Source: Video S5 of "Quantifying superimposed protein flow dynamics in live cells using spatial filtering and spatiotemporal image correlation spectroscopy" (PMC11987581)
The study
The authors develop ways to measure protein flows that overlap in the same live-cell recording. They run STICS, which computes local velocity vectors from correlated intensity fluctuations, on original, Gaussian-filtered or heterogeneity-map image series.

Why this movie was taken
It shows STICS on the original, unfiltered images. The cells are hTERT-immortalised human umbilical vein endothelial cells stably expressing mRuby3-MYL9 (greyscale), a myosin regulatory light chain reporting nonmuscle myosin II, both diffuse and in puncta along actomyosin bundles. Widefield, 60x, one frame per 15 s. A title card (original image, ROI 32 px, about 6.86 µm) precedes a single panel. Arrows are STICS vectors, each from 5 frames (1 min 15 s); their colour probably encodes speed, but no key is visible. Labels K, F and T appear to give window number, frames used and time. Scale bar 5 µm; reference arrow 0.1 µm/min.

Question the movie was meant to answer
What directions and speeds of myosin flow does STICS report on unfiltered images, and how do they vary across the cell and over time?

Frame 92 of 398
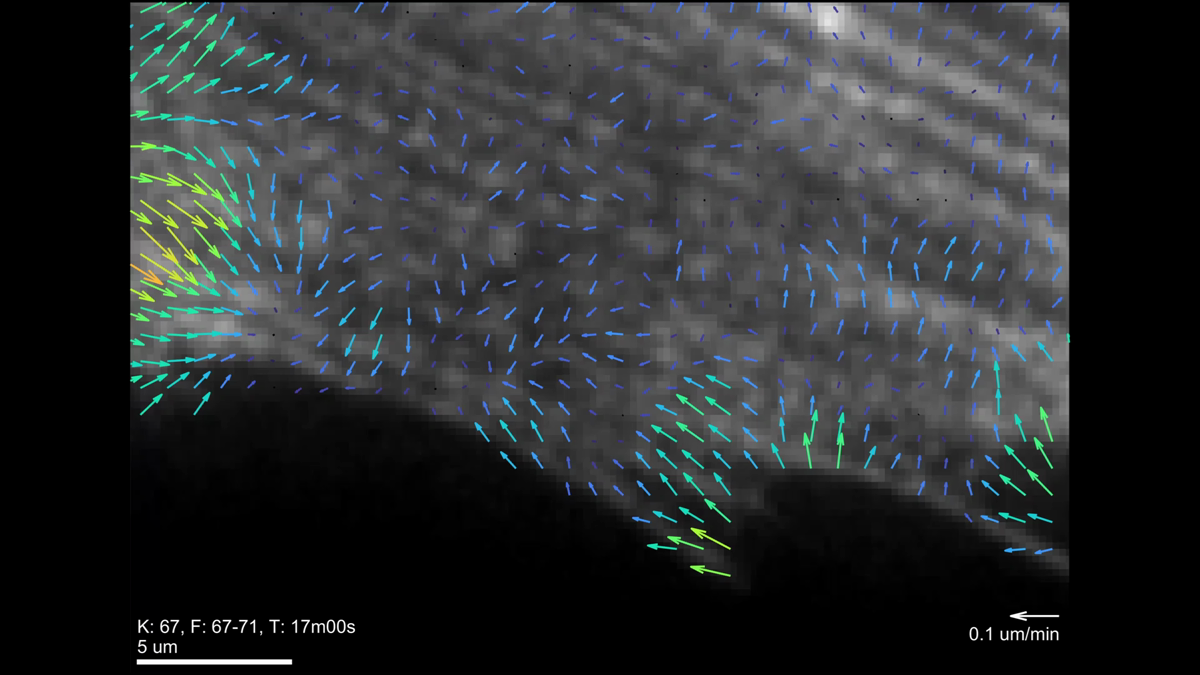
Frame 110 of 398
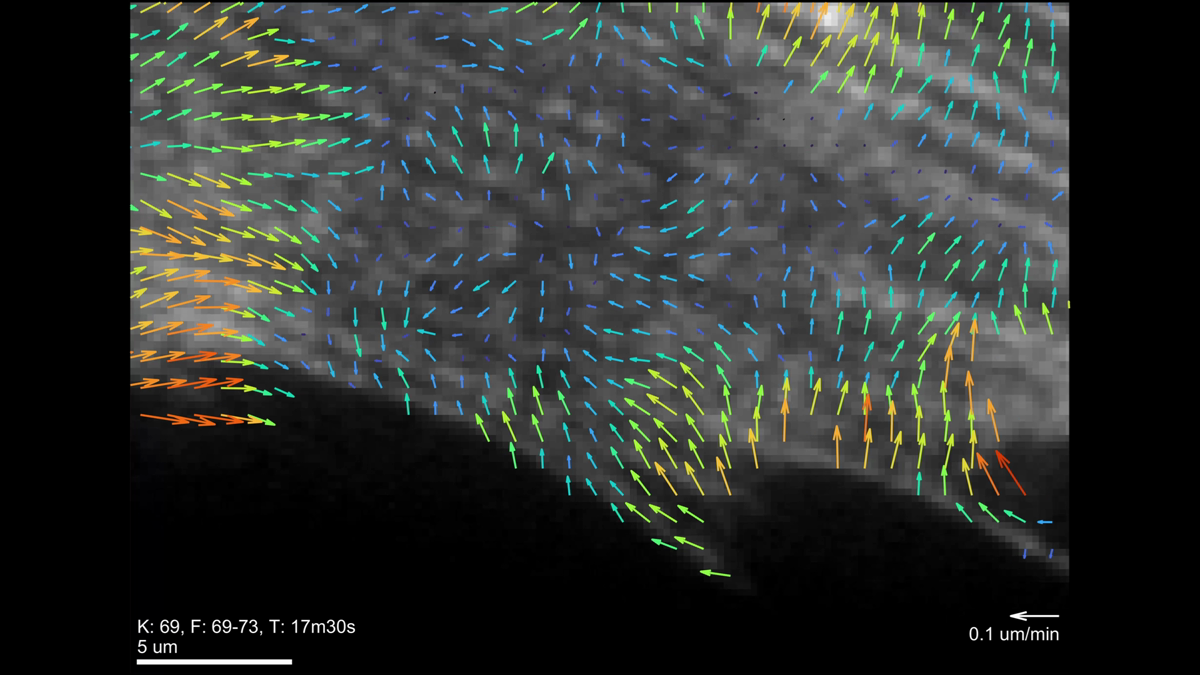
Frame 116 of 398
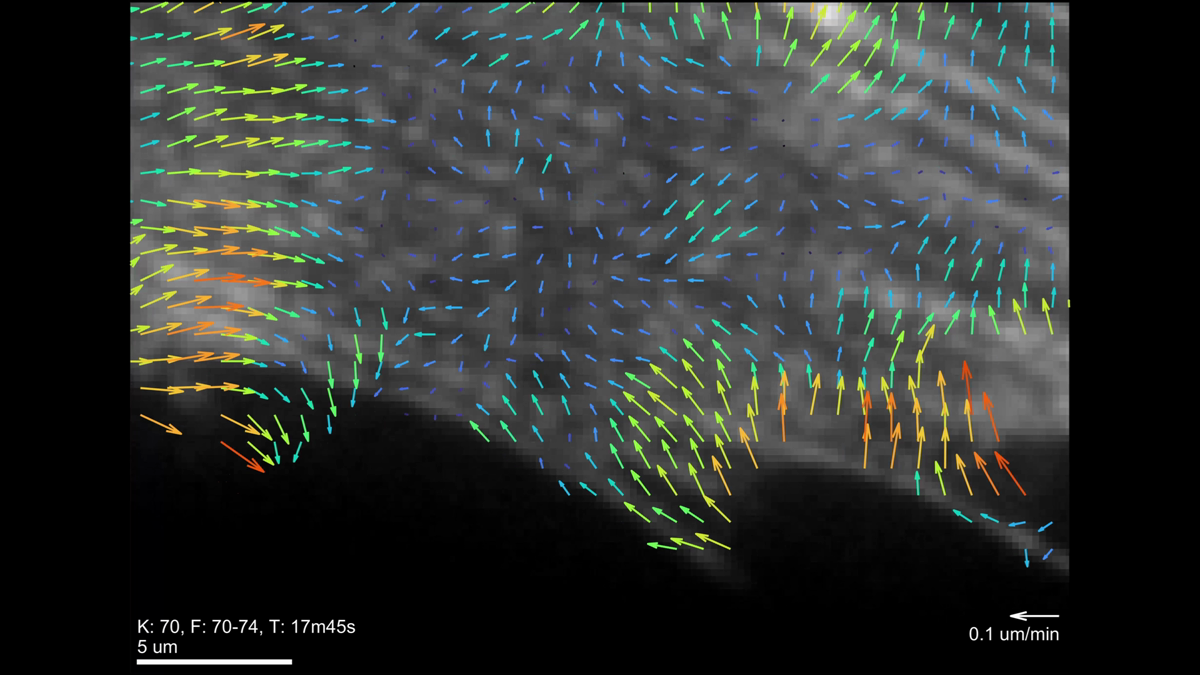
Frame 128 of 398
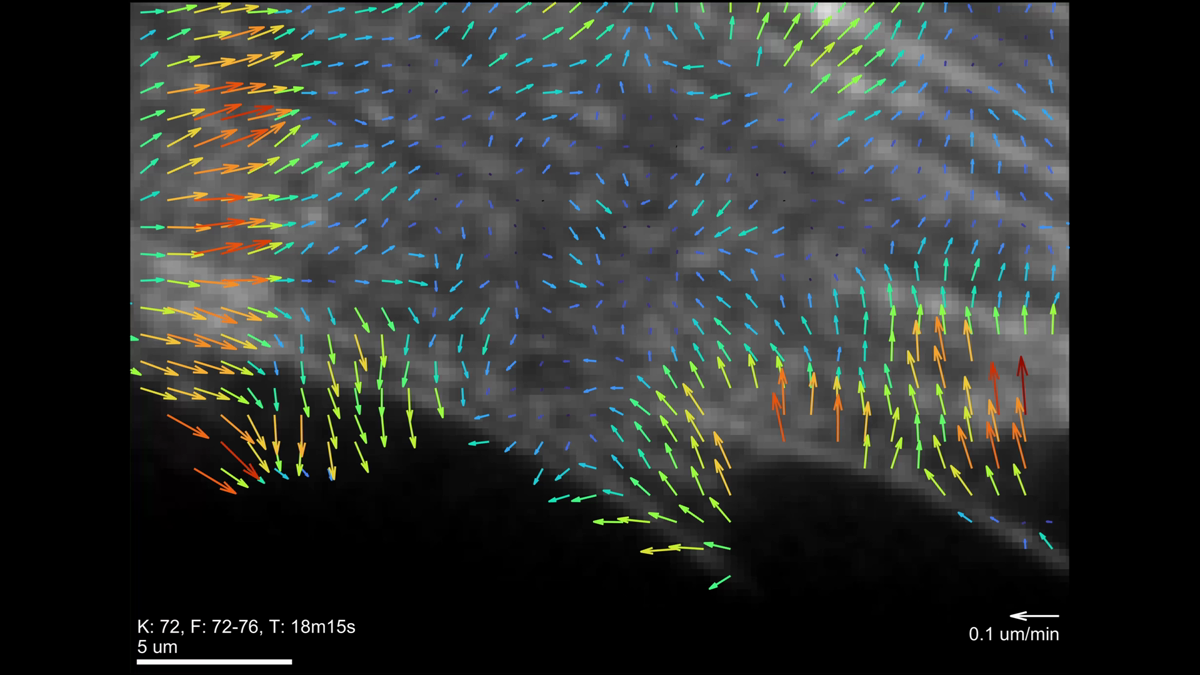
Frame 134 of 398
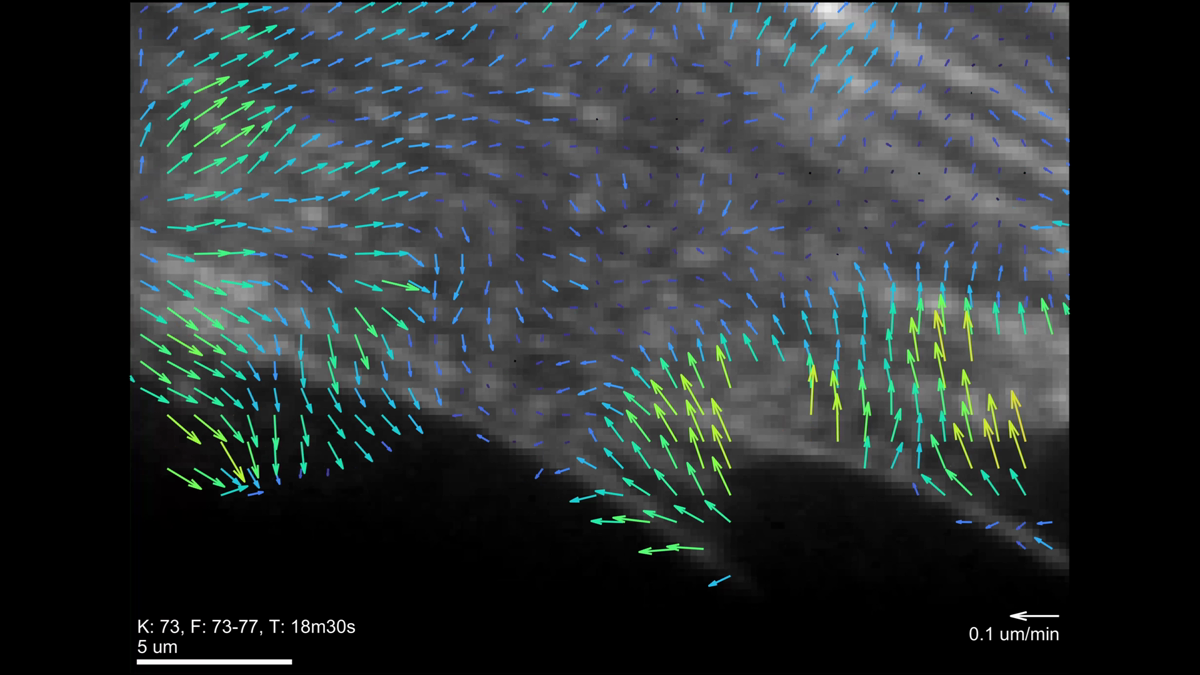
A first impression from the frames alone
Coherent streams are about one analysis region wide and often begin or end abruptly. Seen: with 6.86 µm regions, the mid-interior stream at 21 min and the group behind the patch at 19 min 45 s are roughly one region across, with sharp vector boundaries. With 3.43 µm regions, coherent groups shrink to roughly that width. Inference: one bright or changing feature may dominate every region that contains it, copying its motion across a block. The apparent flow-domain size would then be set partly by the method rather than by actomyosin. Broad groups, such as the drift over the bundles, exceed the small region and are less easily explained this way.

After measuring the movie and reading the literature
Apparent myosin flow patches grow with window size
In one endothelial cell, the published myosin flow arrows stay similar over a longer distance with the larger measuring window than with the half-size one in 17 of 17 overlapping time windows, so patch width partly reflects the analysis; which mechanism does this was not settled.

The arrows in this movie report apparent myosin flow in one endothelial cell. The question is whether the width of the streams belongs to the cell or to the measuring window.

What came out against the reading comes first. I could not rerun the authors' code. My own version, run on arrow-free images of the same cell, gave nearly constant patch length across window sizes (2.4-2.5 um in x), which would count against the claim. It matches the published arrows only at about 0.2-0.5, so it decides nothing.

Seen: in the published maps, arrow similarity reaches further with the 6.86 um window than with the 3.43 um one in 17 of 17 time windows, with a median ratio of 1.72 (range 1.23-2.97; about four independent windows). One podosome cell behaves alike, with no overlap between eight frames at each size (0.82-0.91 against 1.37-1.99 um).

The named examples fit less well. The 19:45 group is about 11 um wide, over one window, and does not halve. The 21:00 stream's size depends on threshold. Abrupt turns are about 7% of neighbouring fast pairs.

Untested in the published pipeline is the cause. One dominant bright spot can produce window-wide blocks in simulation, but here the most variable position predicts the large-window arrow better than the centre in only 4 of 17 windows. Masking bright or changing pixels changed my own arrows little. A broad bright patch is not excluded. The average of small-window arrows beats the central arrow in 17 of 17, and the smoothed-image map does about as well (0.773 against 0.778). I infer that larger windows pool broad intensity change and share pixels. Plain averaging is incomplete: averaged arrows are slower than the real large-window arrows and too smooth at short distance.

I withdraw my earlier claim of a window-independent long-range pattern. In the small-window maps it drops from 0.177 to 0.034 when mean flow is removed, and images drift by about 2 px.

The paper states the window trade-off in words but its Figures 2-5 plot no length against window size. An earlier podosome paper already discounted correlation due to overlapping windows, up to 1.6 um. What remains new is only the size of a known method effect in two cells, a caution against reading patch width as biology.

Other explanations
(a) One dominant bright or changing feature copied across a block (first reader), about 15% as the general cause. FOR: in simulation a single moving spot makes domains of ROI width at 4 ROI sizes and 2 amplitudes; the paper states quadratic brightness weighting. AGAINST: the ROI 16 arrow at the highest-variance position beats the central arrow in 4 of 17 windows and a random one in 8 of 17; variance weighting adds nothing (0.735 against 0.741); masking the brightest or most-changing 8% of pixels leaves my own arrows at cosine 0.94 and 0.95, 7 windows, against 0.98 for a displaced mask, but in a weakly matching pipeline. A broad patch, such as that at the left margin, is not excluded.
(b) Real 5-10 um myosin intensity waves seen by ROI 32 and lost by ROI 16: about 50% as co-cause. FOR: Gaussian-filtered map agrees with ROI 32 at cosine 0.74 and with ROI 16 at 0.41; both named groups recur there at 8-13 um. AGAINST: that filter and its ROI 32 broaden domains themselves; published ROI 16 directions are barely correlated at 6-7.7 um once mean flow is removed (0.034; 0.177 with it kept).
(c) Smaller ROI is noisier: not separable here, since noise in overlapping windows also correlates at window scale.
(d) Drift of about 2 px over 17 images and variable sharpness: about 10% as main cause; can explain uniform arrows, not ROI scaling.

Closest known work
PMC5062568 (opened, passages): podosome STICS with 16 px overlapping windows. Same: measures pair vector correlation with distance and counts only correlation beyond the 1.6 um expected from oversampling as biological. Different: podosomes rather than endothelial myosin; one ROI size in the passages read; longer time window, immobile filter and neighbour-similarity filter. PMC11987581 (source, opened): ROI trade-off stated qualitatively. Other search hits were not opened and none looked closer by title and abstract. Left as new: only a number for this cell and one podosome cell, that is a scaling of a known method effect.

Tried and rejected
My first submission claimed a window-independent longer-range pattern; the mean-flow check mostly removed it, so it is withdrawn. Own STICS re-run recovers a known synthetic shift but matches published arrows poorly, with larger speeds (slopes 1.0-2.8); kept only as weak evidence. Its surrogates at ROI 40 give a longer length than real data (2.85 against 2.37 um), as does y at ROI 32 (2.36 against 1.87), both against a real excess. Thresholded patch size depends too much on threshold. Speed mismatch at the lower margin (0.10-0.24 against published 0.04-0.06 um/min at 4 of 6 columns) was not pursued.

